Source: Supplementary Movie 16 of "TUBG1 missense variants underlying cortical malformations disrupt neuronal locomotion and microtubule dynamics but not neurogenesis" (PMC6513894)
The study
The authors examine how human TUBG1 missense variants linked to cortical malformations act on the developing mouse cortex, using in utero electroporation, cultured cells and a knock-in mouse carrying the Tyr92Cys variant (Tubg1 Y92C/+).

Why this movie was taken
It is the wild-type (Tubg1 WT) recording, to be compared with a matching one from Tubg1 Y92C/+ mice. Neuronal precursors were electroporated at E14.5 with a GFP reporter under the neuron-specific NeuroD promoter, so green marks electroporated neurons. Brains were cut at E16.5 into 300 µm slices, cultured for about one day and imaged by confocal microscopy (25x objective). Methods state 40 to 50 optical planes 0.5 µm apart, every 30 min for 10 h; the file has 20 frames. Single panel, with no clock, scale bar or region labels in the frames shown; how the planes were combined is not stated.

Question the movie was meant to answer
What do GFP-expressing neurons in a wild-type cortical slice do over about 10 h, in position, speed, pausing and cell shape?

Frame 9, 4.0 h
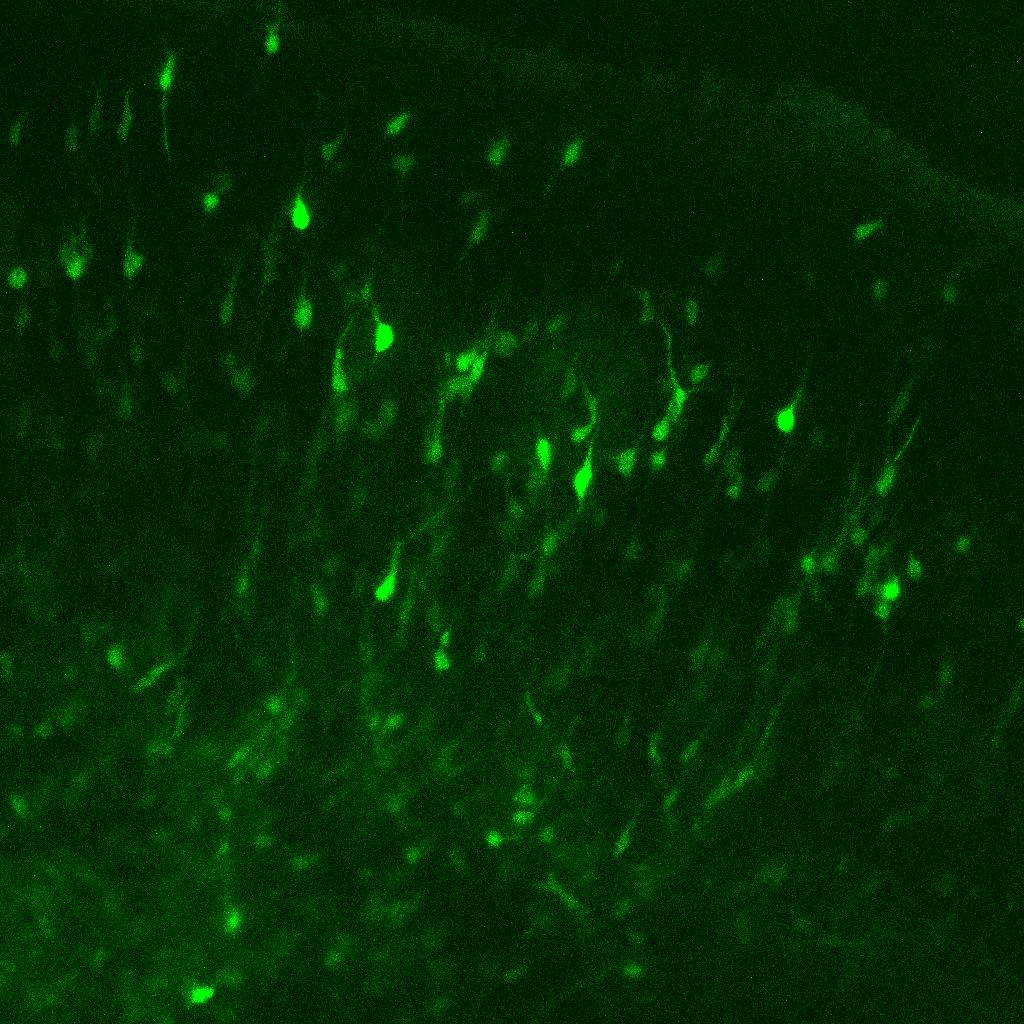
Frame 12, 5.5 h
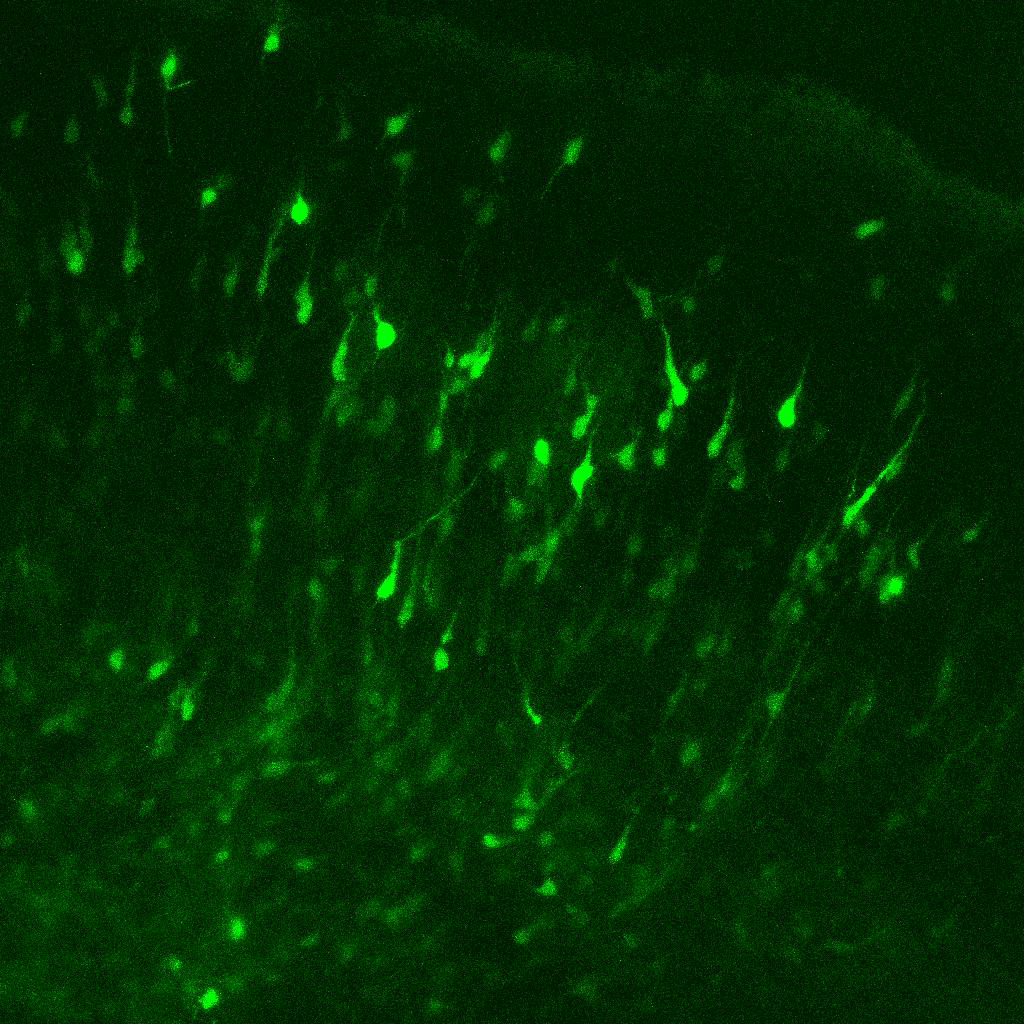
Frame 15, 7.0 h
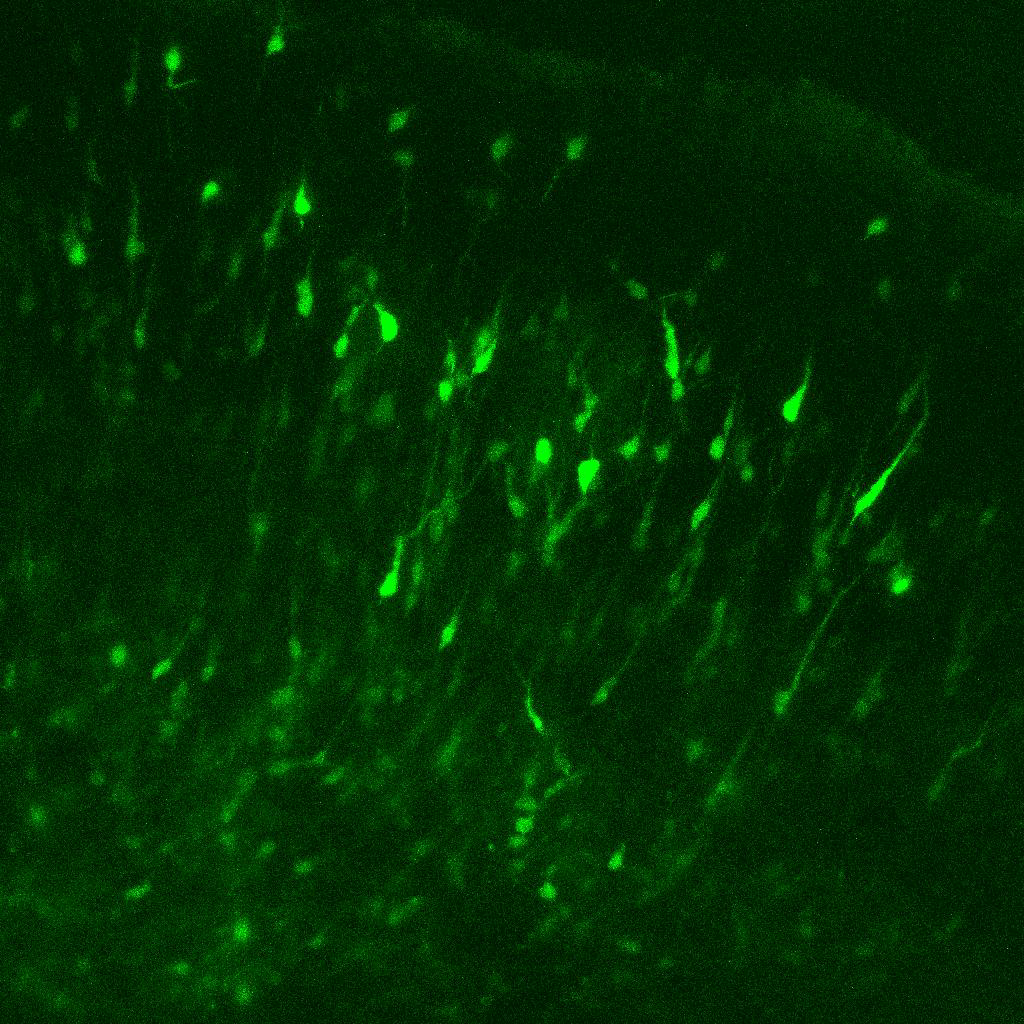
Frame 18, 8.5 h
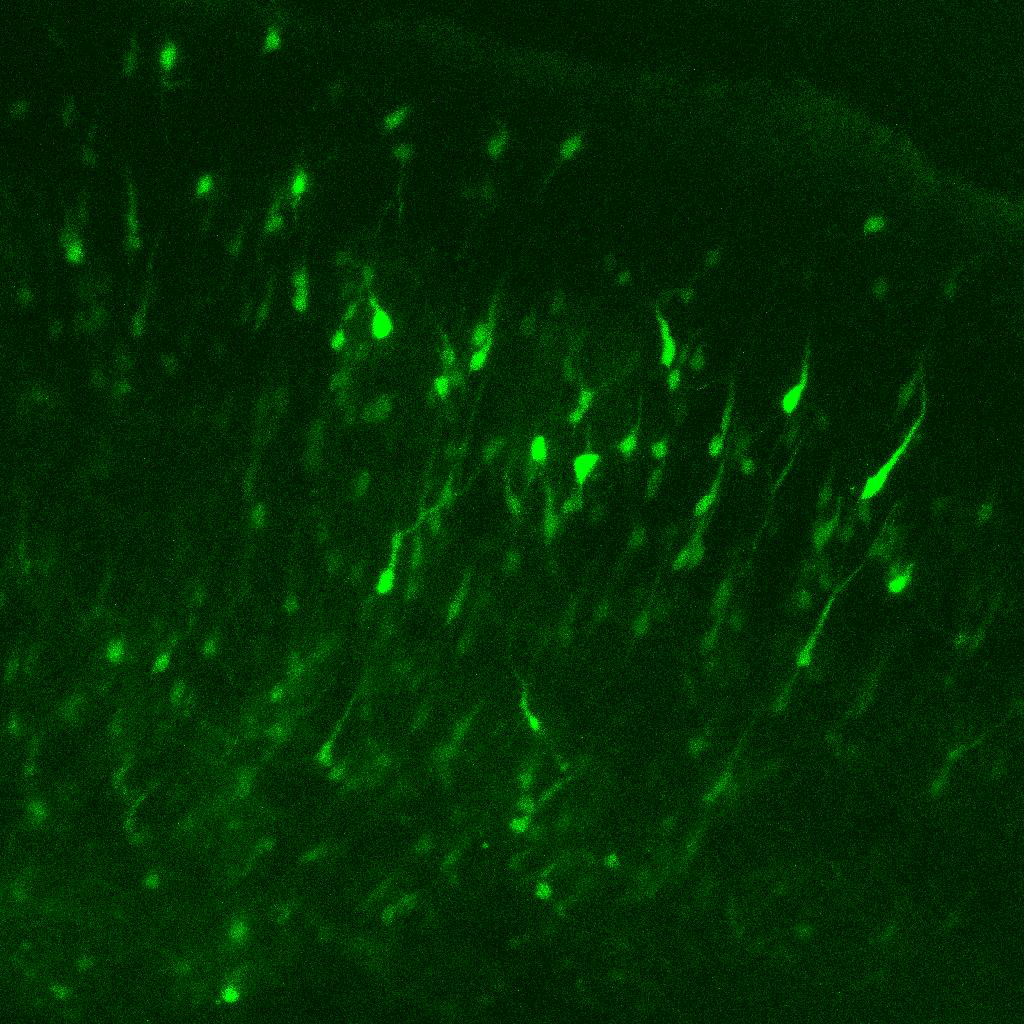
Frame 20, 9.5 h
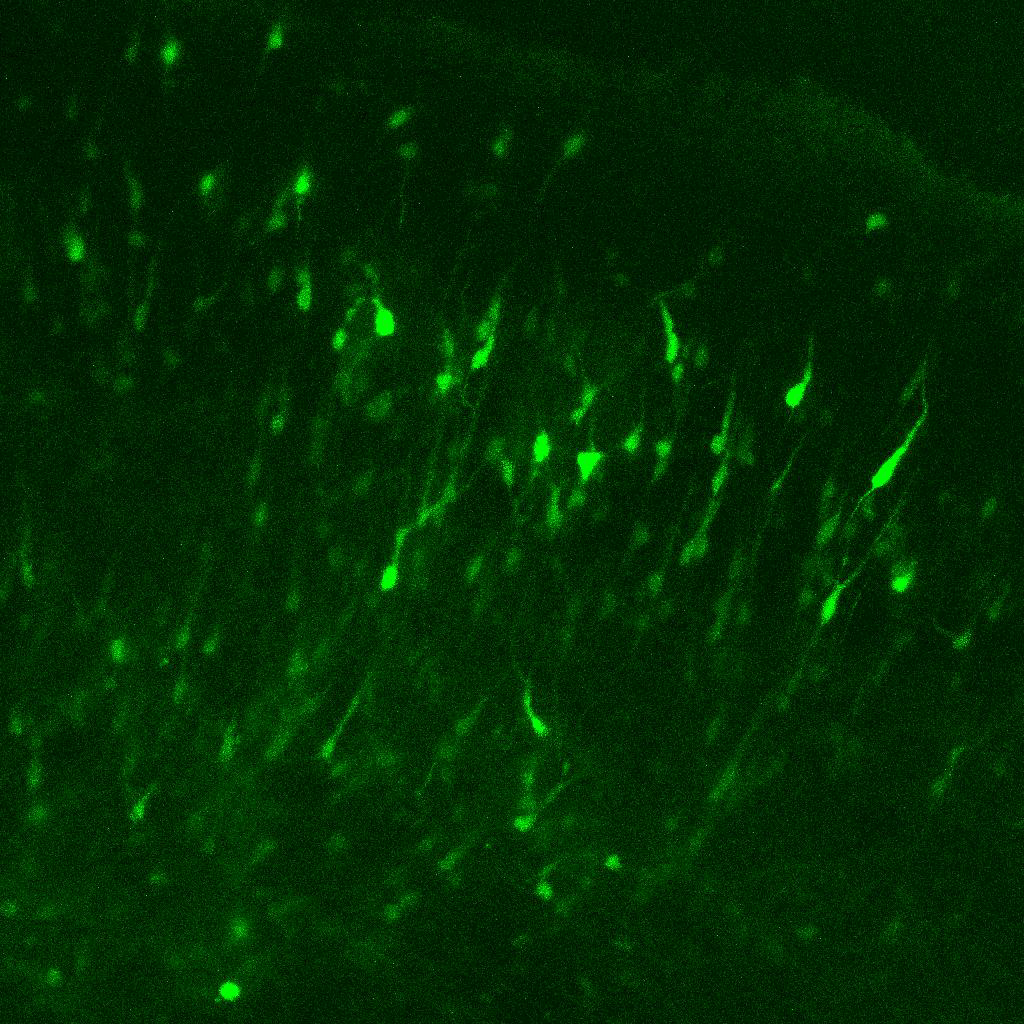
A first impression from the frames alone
A paused bipolar neuron replaces its tapered pial pole with a broad, flat-topped triangular soma. Frames: at 4.5-5.5 h this soma tapers into a pia-directed process and has a trailing process. From 6.5 h its pial side broadens, and by 8.5-9.5 h it is an inverted triangle with two pial corners, no thick leading process and almost no travel. Rounded neighbours in the same row do not change this way. Established: migrating neurons normally hold one dominant leading process and suppress others. Inference: this neuron may be losing leading-pole polarity or splitting its leading process, a partial return to a multipolar form or an early move to dendrite formation in place. The notes only call such cells paused. Stress, or a second cell behind it, could mimic the shape.

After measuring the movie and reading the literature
A stalled neuron's spindle-shaped body becomes a triangle
One stationary nerve cell, of 41 followed in a normal mouse brain slice, changed from a spindle to a flat-topped triangle within a few hours while keeping a thin process toward the brain surface; the cause is untested, and the paper already counts how often two-ended cells become many-armed.

What cannot be tested comes first. The file has no separate z-planes, membrane label or centrosome label, so whether this cell lost polarity, tilted or was reshaped by its surroundings is open.

What is seen is one cell. A bright neuron in the middle of the cortical wall is a spindle tapering toward the brain surface at 4-6 h. From 6.5 h its surface-facing end is broad, and by 8-9 h it is an inverted triangle with a nearly flat top; the mean width of its upper quarter rises from 3-5 px to 18-19 px, in the same direction at four thresholds. It does not travel toward the surface: its 16 px rise equals the tissue drift measured with the cell masked out.

It is rare. With a score that does recover this cell, 1 of 41 followed somata in the movie meets the criterion, and 0 of 181 in four other movies. The cut-offs were set after seeing the cell, so this is a description, not a test, and no difference between genotypes is claimed. Two look-alikes noted by eye did not meet it.

The first reader was right about the shape and partly wrong about the process. The thick tapered base goes, but a thin process still leaves the middle of the flat top in every frame from 6.5 h, clear near the soma and weak further out. No arms are seen at the corners. That weakens, without excluding, a split leading process or a return to a multipolar form.

Several results count against a tidy story. About 40% of the soma is saturated. Area is steady at the higher threshold but rises 10% at the lowest. A neighbour that looked like the reverse change scores no change over frames 10-20, so I no longer use it.

The best-supported account, inferred, is local reshaping: the thick base of the leading process is drawn into the soma of a stalled neuron. A review I opened describes a dilation at that place in moving neurons, not this flat-topped stall.

The nearest paper is the source itself. Fig. 5k counts bipolar neurons becoming multipolar in this experiment, about 17% in wild type by eye, unchanged by the mutation, and Fig. 3j shows that most non-migrating control neurons lack a forward centrosome. The supplementary text returned lists no further live imaging of slices. Only the geometry of one cell is left as new, so interest is low.

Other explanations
1. Start of a bipolar-to-multipolar transition, or a split leading process. 0.22. For: two corners; the paper reports such transitions in about 17% of wild-type bipolar cells (by eye); possible second pial branch in frames 1-3. Against: no corner arms, thin process kept. Thin arms below detection are not excluded.
2. Tilt or rotation of a flattened soma, or focus drift. 0.15. For: tissue drift to 18 px and brightness changes; only one flattened view; main change falls between frames 13 and 14. Against: 0 of 40 other tracked somata in the movie meet the criterion, so it is not a field-wide focus effect. Single-cell tilt is untested.
3. Second soma overlapping. 0.04. For: a dim blurred body on the lower right flank; 10% area rise at threshold 90. Against: threshold 160 and 200 areas do not rise.
4. Stress, or blocking by an obstacle. 0.04. For: a hazy disc lies pialward in the median image. Against: no blebbing or fragmentation; disc unidentified.

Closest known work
Nearest: PMC6513894 (source, opened): same recordings; counts bipolar-to-multipolar transitions and centrosome position in non-migrating neurons. Left as new: only the flat-topped geometry of one cell with its thin process kept.
PMC5532600 (opened, passages): review of the dilation at the base of the leading process in locomoting cortical neurons. Same cell region; differs in being forward movement.
PMC5440592 (opened, passages): review; leading processes branch at the marginal zone and nuclear movement stops there. Differs: this cell is mid-wall and shows no arms.
PMC4231986 (opened, passages): review of multipolar migration; branched leading processes in Cdk5-deficient cells. Differs: normal direction is multipolar to bipolar.
PMC7596244 (opened, passages): macaque pauses and shapes; differs in species.
PMC7642122 (abstract only): interneuron leading-process branching; other cell type.

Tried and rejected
Second overlapping cell: not supported, core area does not rise. Threshold effect: same at four thresholds. Real travel: rejected, and repeated with the target masked because the first drift window contained it. Complete loss of the leading process: rejected close to the soma. Neighbour as a reverse conversion: seen by eye at frames 7-20, not supported by the score over frames 10-20, withdrawn as evidence. First shape search failed its own positive control and is replaced by a check, which recovers the target. Two other movies have one track each with the opposite change (empty vector and TUBG1-WT), not inspected. A drift script failed. Pixel size not given in passages read.

